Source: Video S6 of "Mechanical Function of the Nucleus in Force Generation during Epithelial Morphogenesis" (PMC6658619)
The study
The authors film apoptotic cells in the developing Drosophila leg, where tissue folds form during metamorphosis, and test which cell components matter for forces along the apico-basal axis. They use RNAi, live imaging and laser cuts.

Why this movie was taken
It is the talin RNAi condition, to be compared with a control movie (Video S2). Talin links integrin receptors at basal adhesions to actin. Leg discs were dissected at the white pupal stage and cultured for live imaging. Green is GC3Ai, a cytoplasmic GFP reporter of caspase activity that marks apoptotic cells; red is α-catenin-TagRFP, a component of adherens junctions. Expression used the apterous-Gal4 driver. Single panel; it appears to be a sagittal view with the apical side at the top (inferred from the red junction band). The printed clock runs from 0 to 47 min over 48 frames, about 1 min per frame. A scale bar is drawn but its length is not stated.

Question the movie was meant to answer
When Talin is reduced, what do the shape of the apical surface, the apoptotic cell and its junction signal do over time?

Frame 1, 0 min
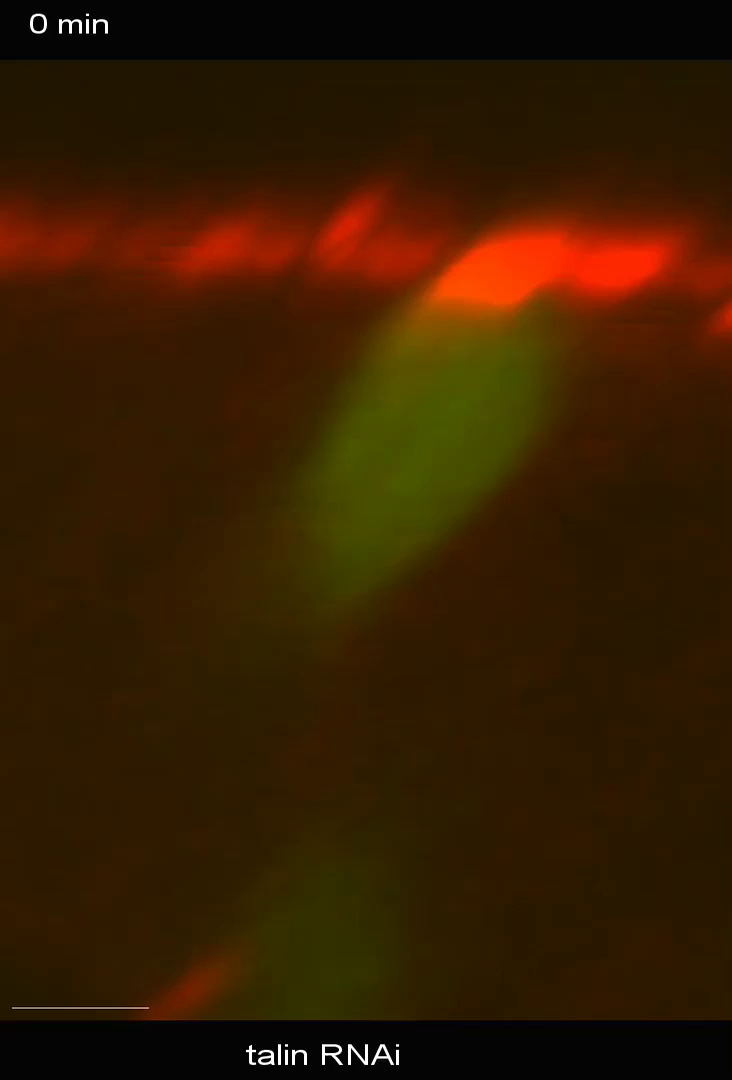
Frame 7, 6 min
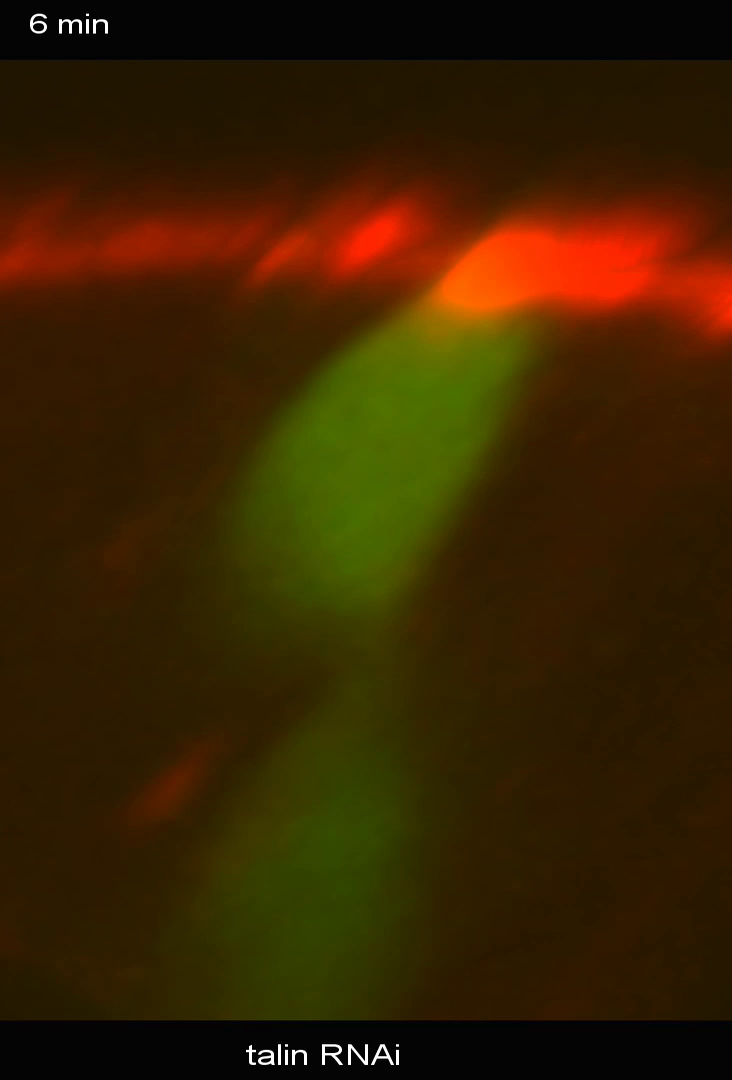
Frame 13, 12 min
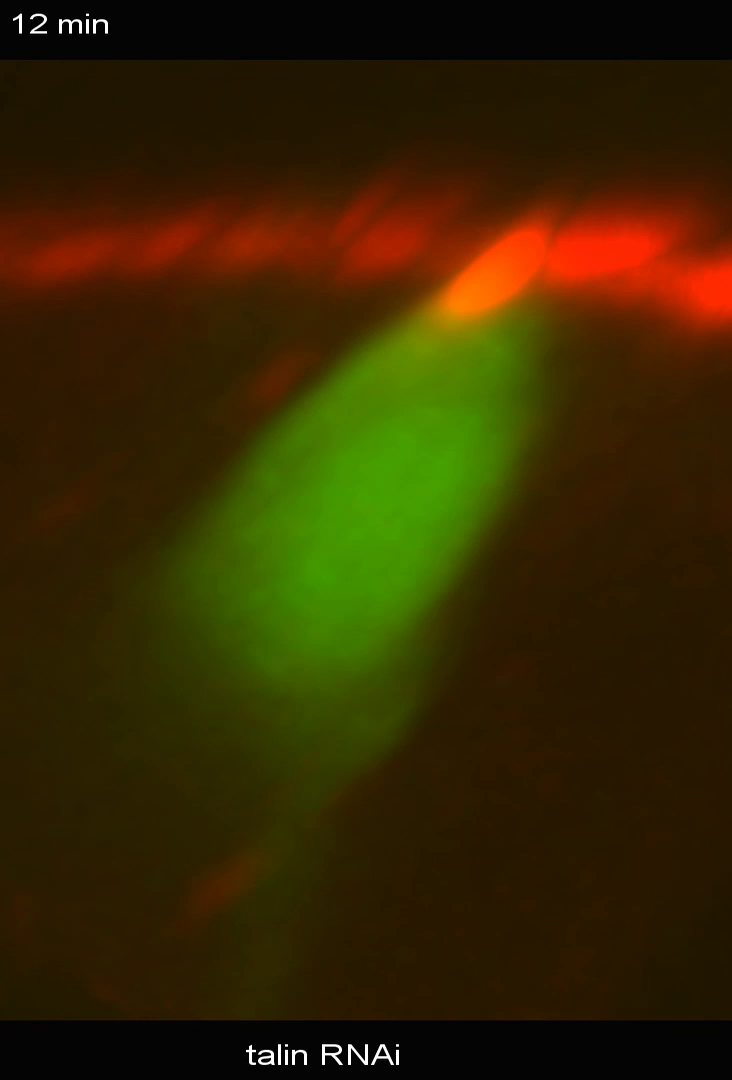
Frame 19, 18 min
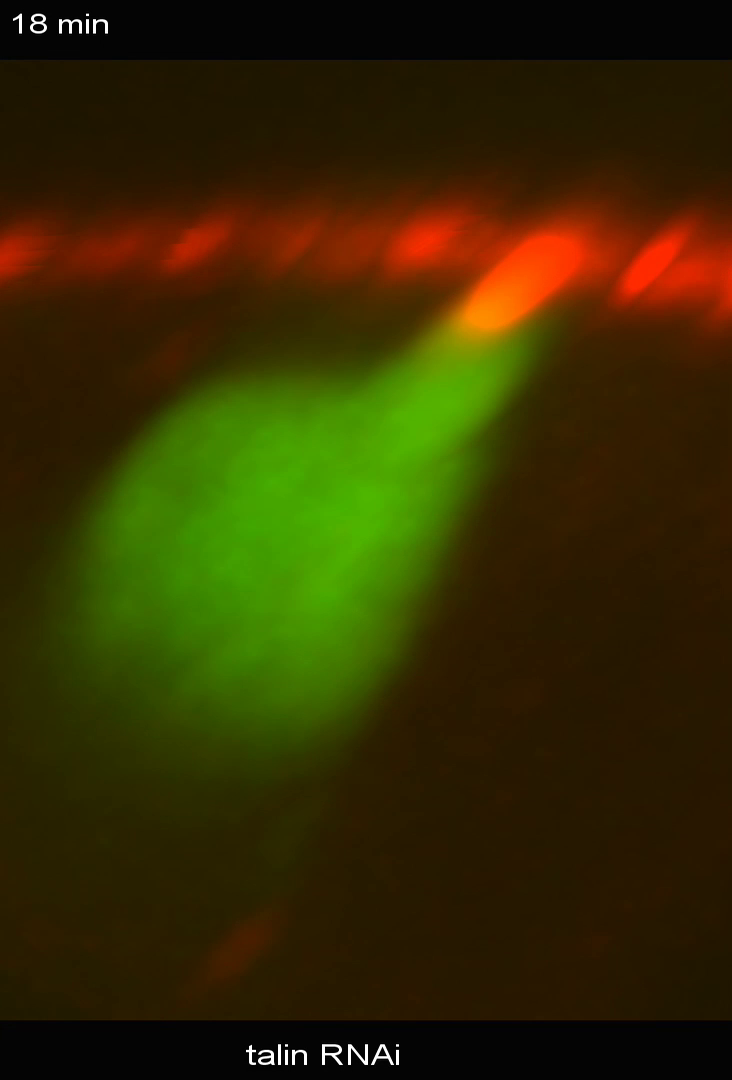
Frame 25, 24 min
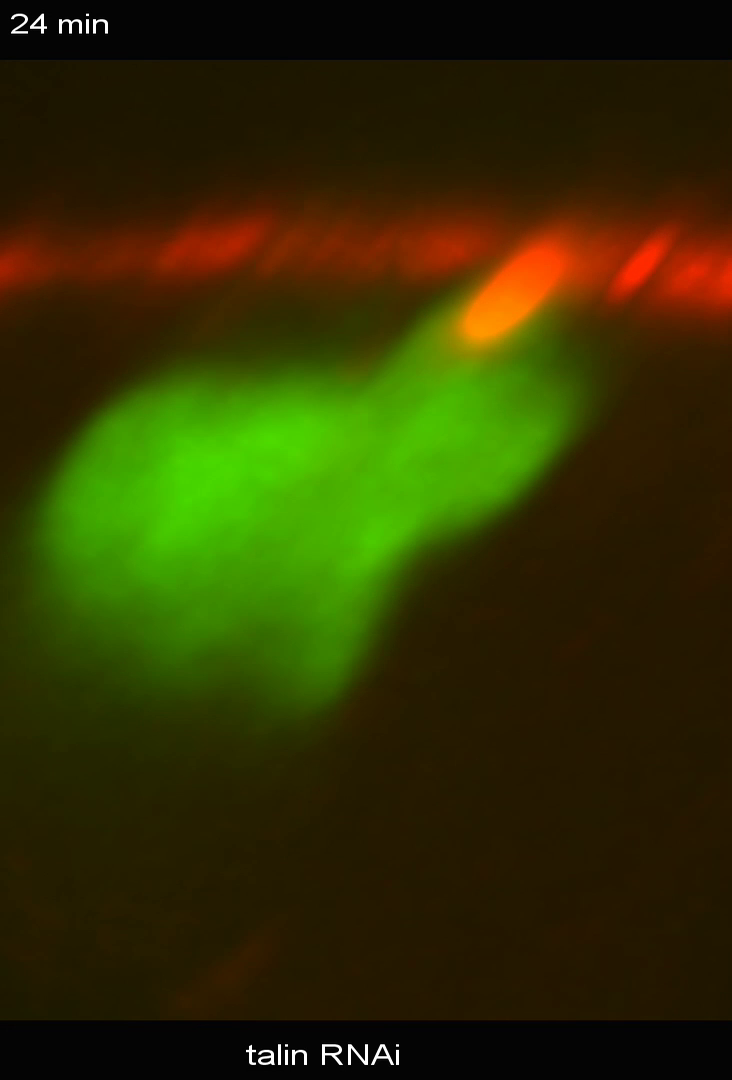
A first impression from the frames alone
The cell becomes a slim, straight column just as its apex dips, then loses that shape as deep cytoplasm rises. Seen: at 6 min the cell is an upper bulb, a faint neck and a deep body, on a kinked slanted path. By 8 min it is one smooth column, steeper and narrower, and the apex is at its shallow low point. By 10 to 12 min it is short, broad and slanted again, and the apex recovers. Known: earlier work on this tissue describes an apico-basal actomyosin structure that pulls on the apex. Inference: the straight column may be the only moment when the cell is loaded along its full length, and the change to a short body may be the release. That would mean Talin loss shortens the time the load is held more than it prevents loading. The notes mention the joining and the dip but not the straightening.

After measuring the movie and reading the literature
A dying cell straightens briefly, then shortens
In the one talin-depleted fly leg cell filmed here, the glowing upper and deep parts of the dying cell join into a fairly straight column at about 7-9 minutes and then gather upward into a shorter body, but whether the straight shape carries a load was never tested.

The mechanical reading could not be tested here. There is no myosin, nucleus, laser cut or z-stack for this cell, and the evidence is 1 of 1 talin RNAi cell.

The first reader said that a dying cell becomes a slim, straight, steep column as its apex dips, then loses that shape. Part of this is in the pixels. Until 5 min the cell shows an upper bulb and a fainter deep body offset from it. The gap then fills, and the midline goes from 20-43 px off a straight line to 6-11 px at 8-11 min by two methods. From 9 to 13 min green leaves the deep half and gathers above.

Other parts do not hold. The cell is still straight at 10 and 11 min, when it is already short. The whole axis does not get steeper and the column as a whole does not get narrower. Some results favour the reader: the upper segment steepens by about 4 degrees and the upper bulb narrows at 8 min, and fixed thresholds show straightness lost at 12-13 min, where the relative measure does not agree. The junction drops about 18 px at 8 min and relaxes, but the whole band shifts in the same step, it is deep again at 15-16 min, and depth does not correlate with straightness over 21 frames.

The plainest explanation is that two offset bodies look kinked while the neck is dim, and straight once it fills. A similar joining is seen by eye in the one control cell. Reporter brightening contributes, and movement through the section remains a serious rival: a deep red streak moves up and turns back as the neck joins.

Straightness is a poor marker of load. The klarsicht RNAi cell is straight in 11 of 11 sampled frames over 20 min, with no dip by eye. In the control, the dip frame is the straightest with a short measuring window but not with a long one, and it is cropped there.

The paper prints this column as 0' in Fig 5F, the end of apical constriction, and the short body as 10'. It places the start of myosin accumulation at that time, with the cable reaching mid-cell about 4 min later in a control cell. It also already reports a shortened pause in nuclear rise without Talin. What is left is a one-cell shape change, partly right as described, with no shown mechanical meaning.

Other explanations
1. Neck and deep body shift relative to the imaged section: about 25%. For: a deep red streak moves from y 908 at 2 min to 784 at 6 min and is back at 852-878 by 8-9 min, turning round as the neck joins. (The spot at y 994 at 0 min may be another one.) Against: orderly upward movement after 9 min. The deciding test, a z-stack, cannot be run; Methods do not say whether this movie is one plane or a projection.
2. Straight column is the loaded state, shortening is release: about 7%. For: apex drop at 8 min with narrowing of the upper bulb; fixed-threshold straightness lost by 12 min as the apex recovers; in the control the short-window midline is at its straightest (residual/width 0.06) in the 15:10 dip frame. Against: straight at 10-11 min after the apex has partly recovered; no correlation over 21 frames; in the control the long window gives 0.10 at the dip but 0.09 at 4:20 with no such dip, and 0.07-0.08 in three later frames of the short window; klarsicht RNAi cell is straight (0.03-0.06) in 11 of 11 sampled frames over 20 min with no dip by eye or in Fig 3G. The paper sets 0' (end of apical constriction) at the column and starts myosin there. Deciding tests, myosin imaging and cuts at 8 min, cannot be run.
3. Brightening past a threshold: about 3%. Against: relative thresholds also give the straightening at 7-11 min.

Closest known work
Nearest: PMC6658619 (source, opened in passages and figures): the same cell in the same two shapes (Fig 5F), and the shortened pause in the rise of the nucleus after Talin loss. Left as new: only the unreported per-minute straightening in one cell, with no shown meaning. PMC6288387 (opened, passages): wing disc nuclei move apically as an actin bundle joining apex and nucleus contracts; same kind of upward gathering, no Talin, no column shape in the passages. PMC6609679 (opened, passages): apico-basal force in EMT cells; no straight-column stage found. PMC5520696 (opened, passages): polar cell extrusion, a different process. Monier et al. 2015 (Nature) seen only as cited, not opened.

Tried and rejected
Fixed and relative thresholds both show straightening at 7-11 min but disagree at 12-15 min. A first apex measure weighted by green was replaced by red only. The S6 surface-edge measure fails from 32 min (junction detaches, band dims). The same edge measure does see the control dip at 15:10 (135-160 against about 95 on the flank) but is noisy elsewhere. The control midline at 15:10 is cropped and touches a second green body. Klarsicht was sampled every second frame. Fig 5F was matched only by eye. The 137 px bar has no stated length, so depths are in pixels. Not run, call budget spent: neck intensity in the control, and a motion test for tissue outside the cell. An earlier draft gave a wrong starting value for total reporter and said straightness was clearly lost only at 16-17 min; both are corrected here.

